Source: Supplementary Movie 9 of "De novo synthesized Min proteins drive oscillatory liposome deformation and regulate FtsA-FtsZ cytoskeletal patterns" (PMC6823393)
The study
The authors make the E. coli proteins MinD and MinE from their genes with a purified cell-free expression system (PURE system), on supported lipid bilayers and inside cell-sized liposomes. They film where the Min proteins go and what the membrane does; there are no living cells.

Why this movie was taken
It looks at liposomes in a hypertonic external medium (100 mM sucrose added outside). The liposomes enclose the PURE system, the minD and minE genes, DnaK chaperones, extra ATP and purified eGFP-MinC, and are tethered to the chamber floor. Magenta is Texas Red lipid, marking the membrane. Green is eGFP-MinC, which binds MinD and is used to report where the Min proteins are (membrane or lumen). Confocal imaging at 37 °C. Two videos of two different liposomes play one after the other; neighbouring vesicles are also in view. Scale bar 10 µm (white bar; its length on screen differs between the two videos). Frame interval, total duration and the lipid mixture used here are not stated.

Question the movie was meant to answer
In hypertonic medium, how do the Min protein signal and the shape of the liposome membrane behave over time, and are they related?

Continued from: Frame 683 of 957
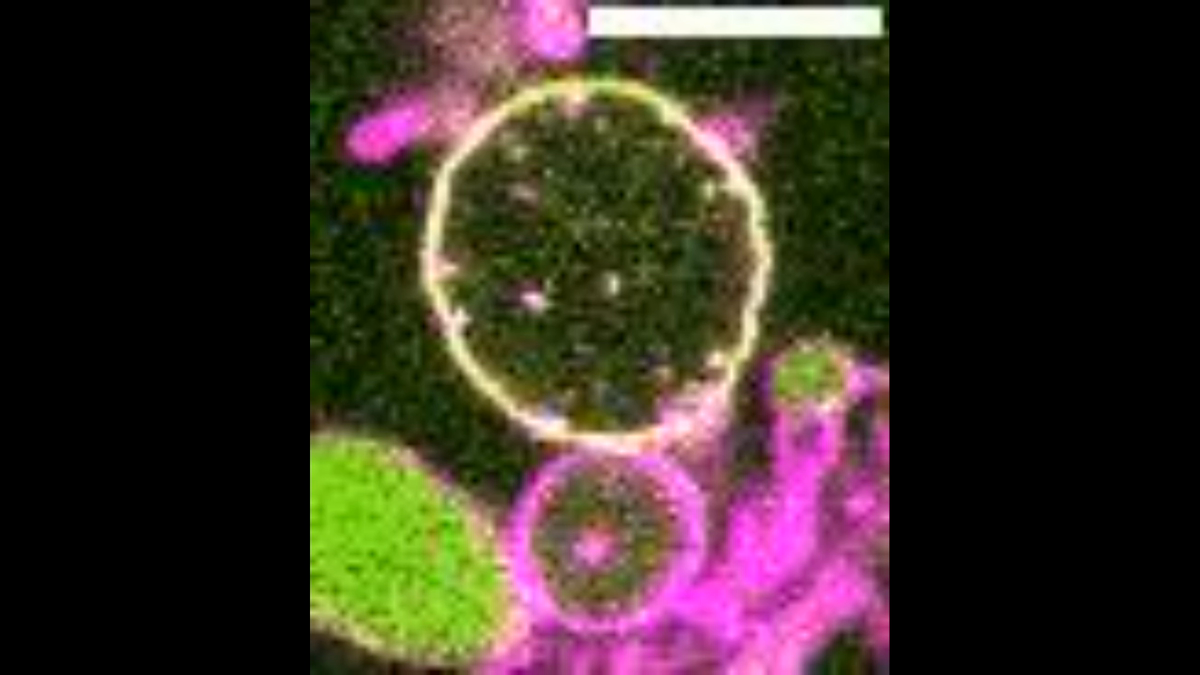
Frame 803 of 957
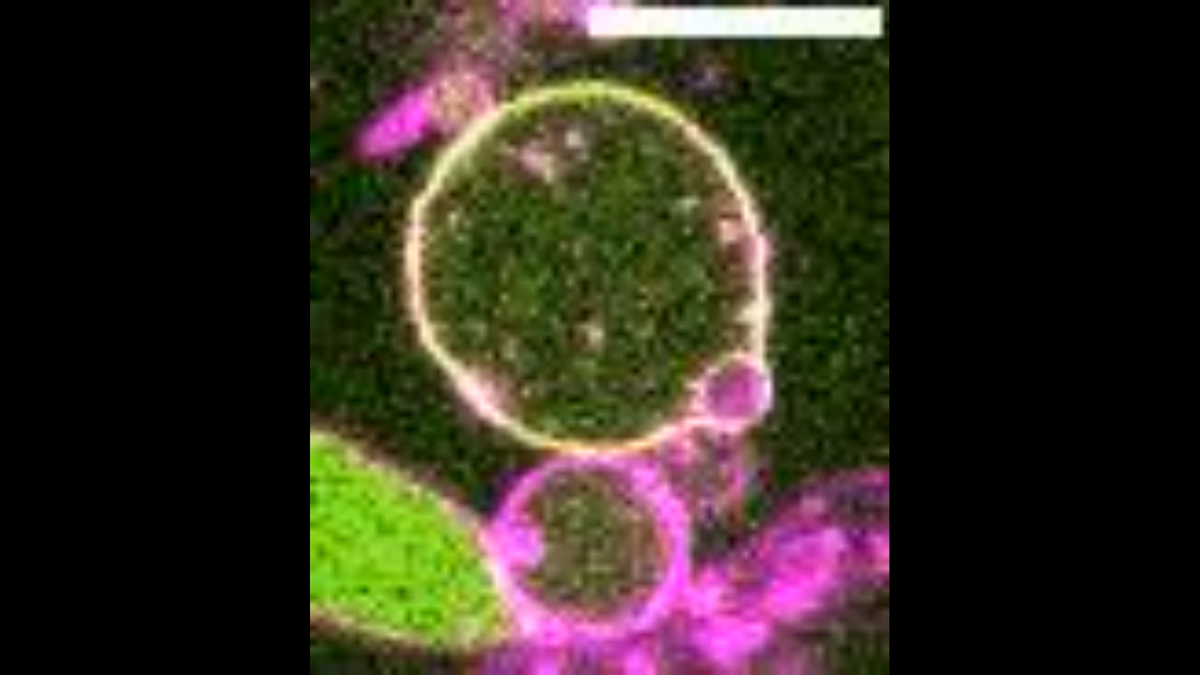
The second liposome finishes one Min cycle and enters another, and its membrane remodelling is now mostly local. At 703 eGFP-MinC still coats the rim, but the vesicle is round and the lumen is beginning to refill; the part of the rim facing the compartment loses MinC first. MinC is luminal from about 721 to 772, then back on the rim at 773. Binding starts at 539, 659 and 773, a cycle of about 115 to 120 frames, roughly half of it spent bound.

Small MinC-positive bodies inside are most evident soon after binding and fewer in the released phase, when one to three lipid spots usually remain; they already thin out by about 703, before release. Some may be inward buds formed on slack membrane while MinD is bound, but a bright lumen hides faint ones, and permanent internal lipid gaining MinC explains part of this.

At 773, with MinC just back, the flank is drawn to a sharp corner where lipid clings outside; this soon relaxes. From 785 another part of the flank forms a short neck toward a 2 µm lipid ring lying outside, and by now that ring is set into the flank. It lacks luminal MinC and started outside, so it is more likely an adhering lipid body being partly wrapped by slack membrane than an inward bud. The luminal neighbour still shows no matching cycle.

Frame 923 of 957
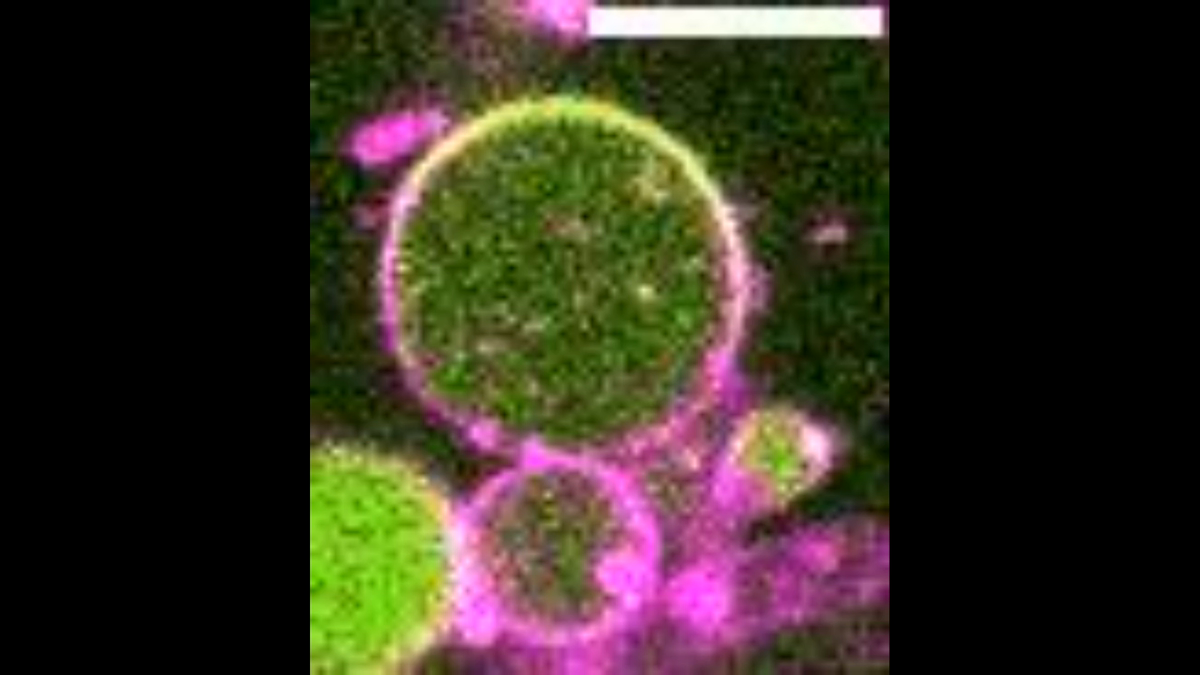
The second liposome releases Min and rebinds it, but this time MinD covers only part of the membrane. By 815 the lipid ring has left the flank and the vesicle is round, although MinC still lines much of the rim; recovery of shape again begins before release is complete. Release then shrinks the coated arc toward the side away from the lipid-rich compartment. By 843 most MinC is luminal, but the lumen stays dimmer than in earlier released phases and that arc keeps a faint signal. MinC returns there from about 863 and until now stays concentrated on half to two thirds of the rim, while the lumen keeps much of its MinC. The new cap thus forms where the previous pulse was last to leave: leftover MinD may have seeded it through cooperative recruitment, while MinE limits its spread. The liposome stays nearly round, suggesting that large bending needs fuller coverage, or that surplus membrane has diminished.

The neighbour, luminal in every earlier view, now binds Min too. At 827 its lumen is suddenly dark and its rim lined with MinC, and its tapered outline has swelled into a rounder one. MinC is luminal again by 845, but the vesicle stays round. It binds and releases once more at 905 to 917 without visible bending. So this vesicle also cycles, out of step with the liposome, and bound Min here goes with rounding rather than stretching, perhaps by freeing an adhering contact.

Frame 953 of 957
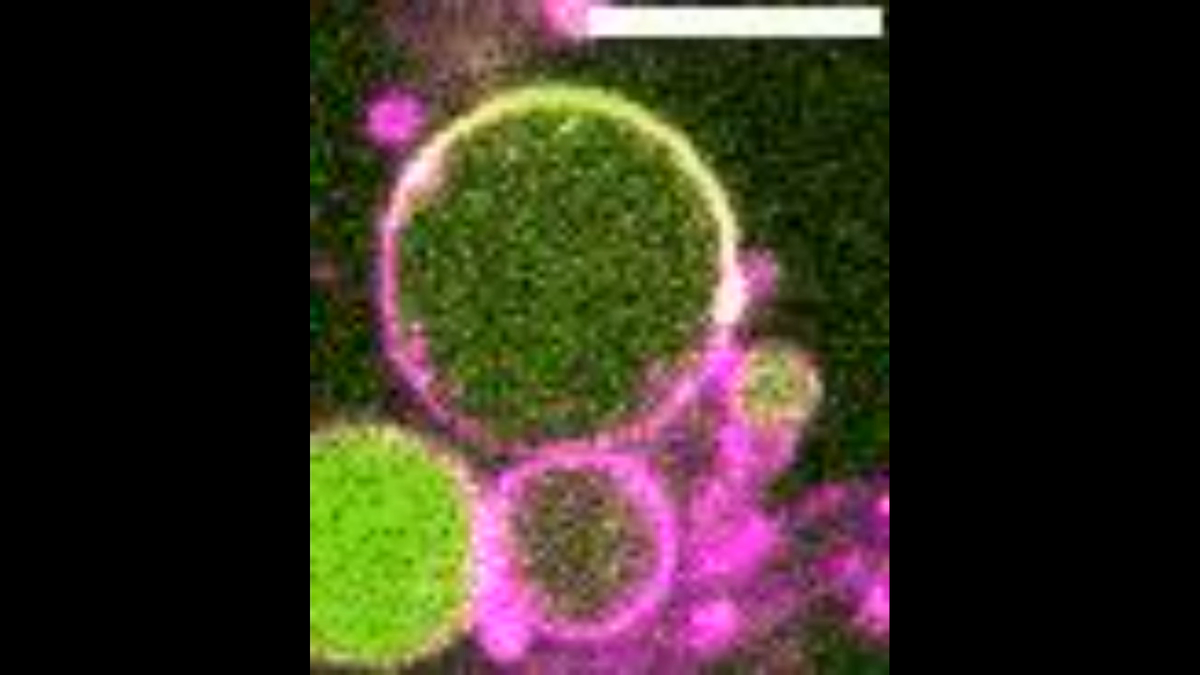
The second liposome keeps its partial MinD cap through this interval, without releasing it or spreading it over the whole membrane. MinC still coats about half the rim, on the arc away from the lipid-rich compartment, while the membrane facing that compartment stays mainly lipid signal and the lumen keeps much of its MinC. Earlier bound phases gave way to a mostly luminal state within about 60 frames, but this cap has lasted about 90, so the behaviour has probably shifted from whole-membrane pulses toward a more stationary polar pattern. Other liposomes in this study also switch from pulsing to other modes. Cooperative MinD rebinding may balance MinE-driven loss there; changing protein levels or ATP could cause the shift, but neither is measured. The cap drifts slightly along the rim, so it is not strictly fixed.

The vesicle stays nearly round. Small MinC-positive spots come and go inside, several near the cap, and could be buds or drifting lipid bodies. A bright MinC and lipid patch forms where the flank meets outside lipid, perhaps folded membrane. The neighbour, after its two brief bound episodes, stays round and luminal here.

Across both liposomes, Min binding and deformation recur together, but this cap shows that binding alone does not guarantee large bending.

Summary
Each liposome encloses a reaction that makes MinD and MinE. ATP-bound MinD binds the membrane cooperatively and carries eGFP-MinC with it; MinE triggers ATP hydrolysis and releases MinD to the lumen. Hypertonic sucrose should leave surplus, low-tension membrane that bends easily. Times are frame numbers, since the interval is unknown; each image is held for about 6 frames.

The first liposome starts with luminal MinC and a rounded outline. MinC moves to the rim from 23, 137, 197, 263 and 317. In the first four events the vesicle then becomes flattened, pear-shaped or teardrop-shaped, and is nearly round again by 41, 163, 223 and 281; the clip ends as the fifth begins. From frame 121 a small lipid vesicle touches it, and later stretches point that way. Frames around 107–119 are decoding failures.

The second liposome, in view from 443, binds Min from 539, 659 and 773, about 115–120 frames apart. It becomes a pear at 545, an oval at 671, and locally pointed or necked at 773–797, recovering each time. From about 863 MinC persists as a partial cap on a nearly round vesicle. Its bright neighbour binds Min briefly at 827–838 and 905–916.

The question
Yes, they are related: Min proteins move repeatedly between lumen and membrane, and the liposome shape changes reversibly with them. Binding comes first: MinC is on the rim of a still nearly round vesicle at 259, 317, 539 and 659, and the largest bending follows within one or two images. Recovery is not simply the reverse. In the first liposome MinC is luminal while the vesicle is still stretched (35, 151, 217, 277), so the membrane lags. In the second the vesicle rounds up while fully coated (569, 689), so bound MinD starts bending but does not hold it. This movie has no control. In the study's film without added sucrose a liposome also elongates as its lumen empties, so an added osmotic shock is not strictly required; in its MinD-only film MinC stays on the membrane of round liposomes. Reversible Min-driven deformation is also known for osmotically deflated vesicles and lipid tubes [PMC7986748].

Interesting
First, the second liposome replaces whole-membrane pulses with a partial cap lasting from about 863 to the end. It forms on the arc that was last to release the previous pulse, after an incomplete release. Leftover MinD may seed it; changing MinD:MinE ratio or ATP could cause the switch. I am confident of the cap, not of why it forms. Longer 3D imaging with purified proteins at set ratios would test it.

Second, small MinC-positive bodies inside the second liposome are most evident soon after binding (545, 671–683, 779–803) and fewer in released phases. They may be reversible inward buds storing surplus membrane, which would explain rounding before release. I am only moderately sure, since a bright lumen hides faint spots and similar spots appear in the MinD-only film. Fast z-stacks and an external membrane-impermeant dye, which open buds would admit, would test it.

Third, the second liposome's neighbour holds much brighter luminal MinC and stays luminal until 821, then binds Min twice, 78 frames apart. It changes from tapered to round during the first event and stays round through the second. Its late start may reflect slower build-up of active MinD, and its rounding the loss of a contact; both are guesses. Labelling MinD and MinE, and measuring DNA content per vesicle, would test them.

